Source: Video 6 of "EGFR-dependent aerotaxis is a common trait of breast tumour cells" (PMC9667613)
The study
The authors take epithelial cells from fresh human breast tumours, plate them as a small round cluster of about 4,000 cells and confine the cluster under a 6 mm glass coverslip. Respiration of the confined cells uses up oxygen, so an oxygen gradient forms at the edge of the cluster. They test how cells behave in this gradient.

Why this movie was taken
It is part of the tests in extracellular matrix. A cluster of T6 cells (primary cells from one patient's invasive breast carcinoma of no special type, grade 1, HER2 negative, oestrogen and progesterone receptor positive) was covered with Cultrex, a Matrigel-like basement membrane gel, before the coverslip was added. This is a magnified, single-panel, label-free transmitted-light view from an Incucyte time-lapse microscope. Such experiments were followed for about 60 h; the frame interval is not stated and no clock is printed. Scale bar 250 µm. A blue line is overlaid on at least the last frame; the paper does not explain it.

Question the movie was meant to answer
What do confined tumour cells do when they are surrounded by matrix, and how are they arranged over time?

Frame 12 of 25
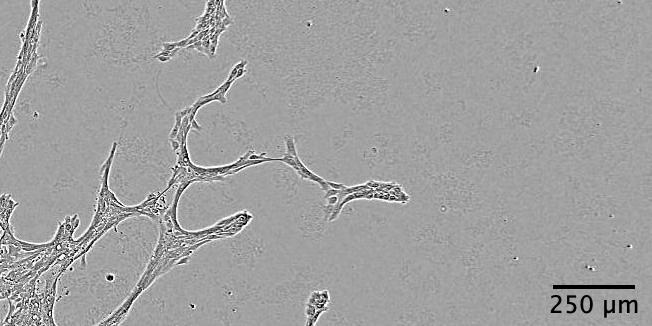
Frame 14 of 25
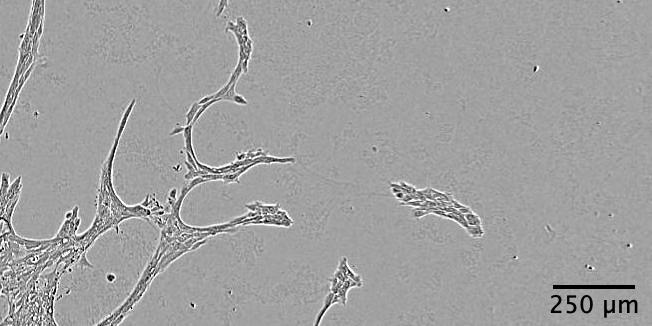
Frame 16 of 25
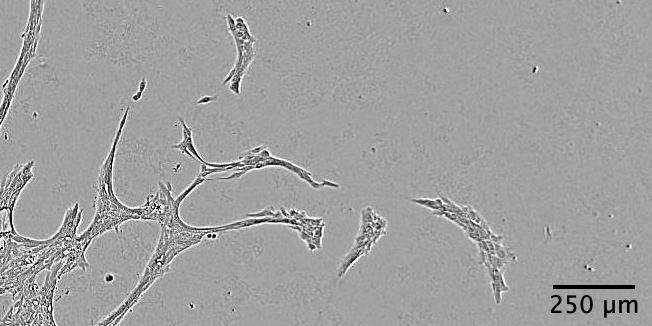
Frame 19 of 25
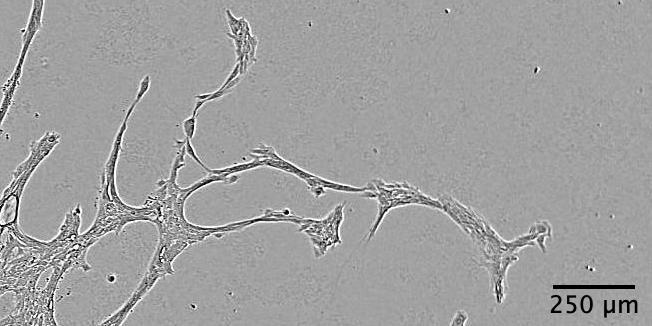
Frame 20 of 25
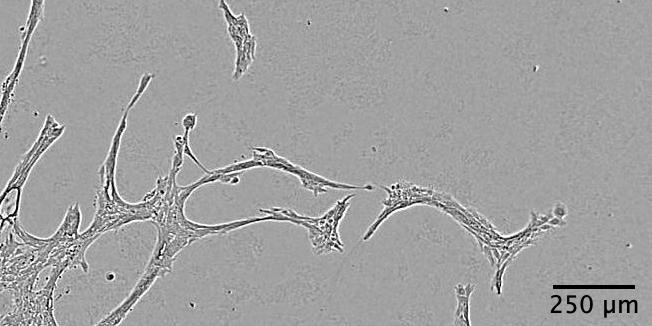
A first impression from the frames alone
A free group stops and spreads on the track left by another group. In frames 14-15 a faint line runs from the far arm toward the departed group's rear. The middle group travels roughly across this line. In frame 17 it reaches the line, stops advancing, and takes a T shape with side projections pointing both ways along it. The far arm's tip and the far group's pointed rear arrive at the same place, and by frames 18-19 all three are one strand. The notes propose tracks only in general. The arrest and sideways spreading at the line's position are more specific. Inference: retraction fibres, deposited matrix or an aligned gel bundle act as a rail or capture line that lets broken networks repair themselves. An alternative is that the group halted because it touched the two neighbouring ends.

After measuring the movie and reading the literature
Broken tumour strands sometimes rejoin along their track
When a strand of breast tumour cells in gel snaps, its ends sometimes grow back together along the faint line they left, and in one case a passing cell group joined there, but the movie cannot show whether the line or the touching cells stopped that group.

What the movie cannot do comes first. Whether a track by itself stops a passing group needs several crossings and frames minutes apart. There is one clear crossing, at an inferred 2 h per frame, so that claim is untested.

What is seen: a strand of primary breast tumour cells in basement-membrane gel thins and snaps at about frames 13-14, freeing its leading group. A faint line spans the gap in frames 14-15. It is real: absent from the early background, stronger than any of 30 control paths, and lying where the strand's body had been, at a median 4-7 µm. By frames 18-19 the strand is whole again, within 4.3 µm of the line.

Does the line guide the ends? Here the evidence is mixed. The line is nearly straight, so a plain chord fits the refilled strand almost as well (6.0 against 4.5 µm in frame 19). Video 5, the same cells in the same gel, has one curved case. A faint arc up to 57 µm off its chord is left at frame 21, and the arm later lies on the arc: 6.1 against 30.7 µm for the chord in frame 22, and 2.5 against 26.2 µm in frame 27. That supports guidance, in one hand-traced event. Rejoining is not the rule either: 3 of 6 breaks in the main movie rejoined by eye, and one of those was lost again.

The second group is the reader's main point. Its front ran at about 95 µm per step up to frame 17 and then stopped. It stopped 40-55 µm beyond the line. In that same frame the arm tip and the far group's rear were about 26-27 µm away, core to core, and all were joined in the next. The right projection runs nearly along the line but also points at the far rear; the left one is not convincing. Contact with the two returning ends explains this at least as well as capture by the track. Stalls and forks also occur here without a visible line, and isolated objects in Video 5 moved less than 30 µm in 31 of 83 steps.

The source paper speaks of leaders opening tracks for followers, but its figure for this experiment and supplement show no rejoining. Lasting cell footprints are known (PMC8257581), as are basement-membrane tracks linking detached vessel pieces (PMC3655287). What is left as new is small: a few live cases of snapped tumour strands rejoining in gel. What the line is made of, and what halted the second group, are open.

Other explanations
(a) The track alone stops and spreads the group. For: halt within 55 µm of the line, projection nearly along it. Against: overshoot, neighbours within about 27 µm in the same frame, n = 1, no repeat. About 0.2.
(b) Chance halt and spreading. For: in the main movie the far group's head forks in frames 16-18 and the lower arm's head fans out and stalls in frames 16-20; in Video 5 a group is T-shaped in clear gel at frame 22, groups near the margin round up and stay, and isolated objects moved less than 30 µm in 31 of 83 two-hour steps (rough tracking, includes small fragments). Against: place and time match both neighbours. About 0.15 as the whole story.
(c) The ends simply grow straight towards each other, without a track. For: in the main movie the chord fits almost as well as the line. Against: the Video 5 arm follows a curve, not the chord. About 0.25 for the main-movie event alone.
(d) Line is a display or registration artefact. Against: absent from the frames 1-9 background, follows the old strand, ends at cells. Below 0.03.
(e) The lower arm's head halts at speckled residue of the far arm's old spur, a second track arrest. No reliable trace could be made; undecided.

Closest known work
Nearest: PMC8257581 (opened, passages). MDCK cells leave lasting footprints (fibronectin, laminin), stay on visited ground, and a second batch migrates more persistently on them. Same: re-use of own and others' path. Differs: micropatterned surface, single cells. Left as new: live rejoining of snapped multicellular tumour strands in basement-membrane gel along their residue, in a few events; the third-group halt is untested.
PMC3655287 (opened, passages): detached vascular islands remain linked to the network by collagen IV tracks and are inferred to rejoin; cites Mancuso 2006 (not opened) on regrowth along empty sleeves. Differs: endothelium, fixed tissue, islands not tracked over time.
PMC8956187 (opened, passages): single HT-1080 cells align collagen that guides them. Differs: fibrillar collagen, single cells.
PMC10198726 (opened, passages): leader neural crest cells build a fibronectin scaffold for trailing cells. Differs: embryo and model.
PMC6834294 (opened, passages): contractile A431 carcinoma cells tear and remodel Matrigel into networks; the line could be such a bundle.
PMC6327038 (abstract opening only): cell forces reorganise matrix during network assembly.
My searches found no paper with a third tumour group halted on a track.

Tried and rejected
Tests the capture claim needs and that cannot be run here: imaging every few minutes to see whether the group stops before contact; many crossings with and without a track; labelled membrane and matrix; cutting the track. Test that came out against the reading: chord control in the main movie, which the line beats only slightly and not in every frame. Automatic line detection on the Video 5 arc failed (0.461 against lowest control 0.444, median 0.632), so the arc was traced by hand; in frame 24 the arm had withdrawn and both distances rise (26.4 and 49.6 µm). A check's Video 5 distances are not used. Object table of a check was empty for merged frames and redone; 'arm tip' and 'far rear' rows of a check after frame 16 pick wrong objects and are discarded. Break list, by eye: rejoined 3 (leading group, frames 13-18, reopened at 20, closed by 22; small spire piece, 16-18; upper group, 15-19, lost again at 20); not rejoined 3 (upper lead group from the spire, 10-12; same group from its arm, 11-12; middle group from its own rear strand, 14-15).

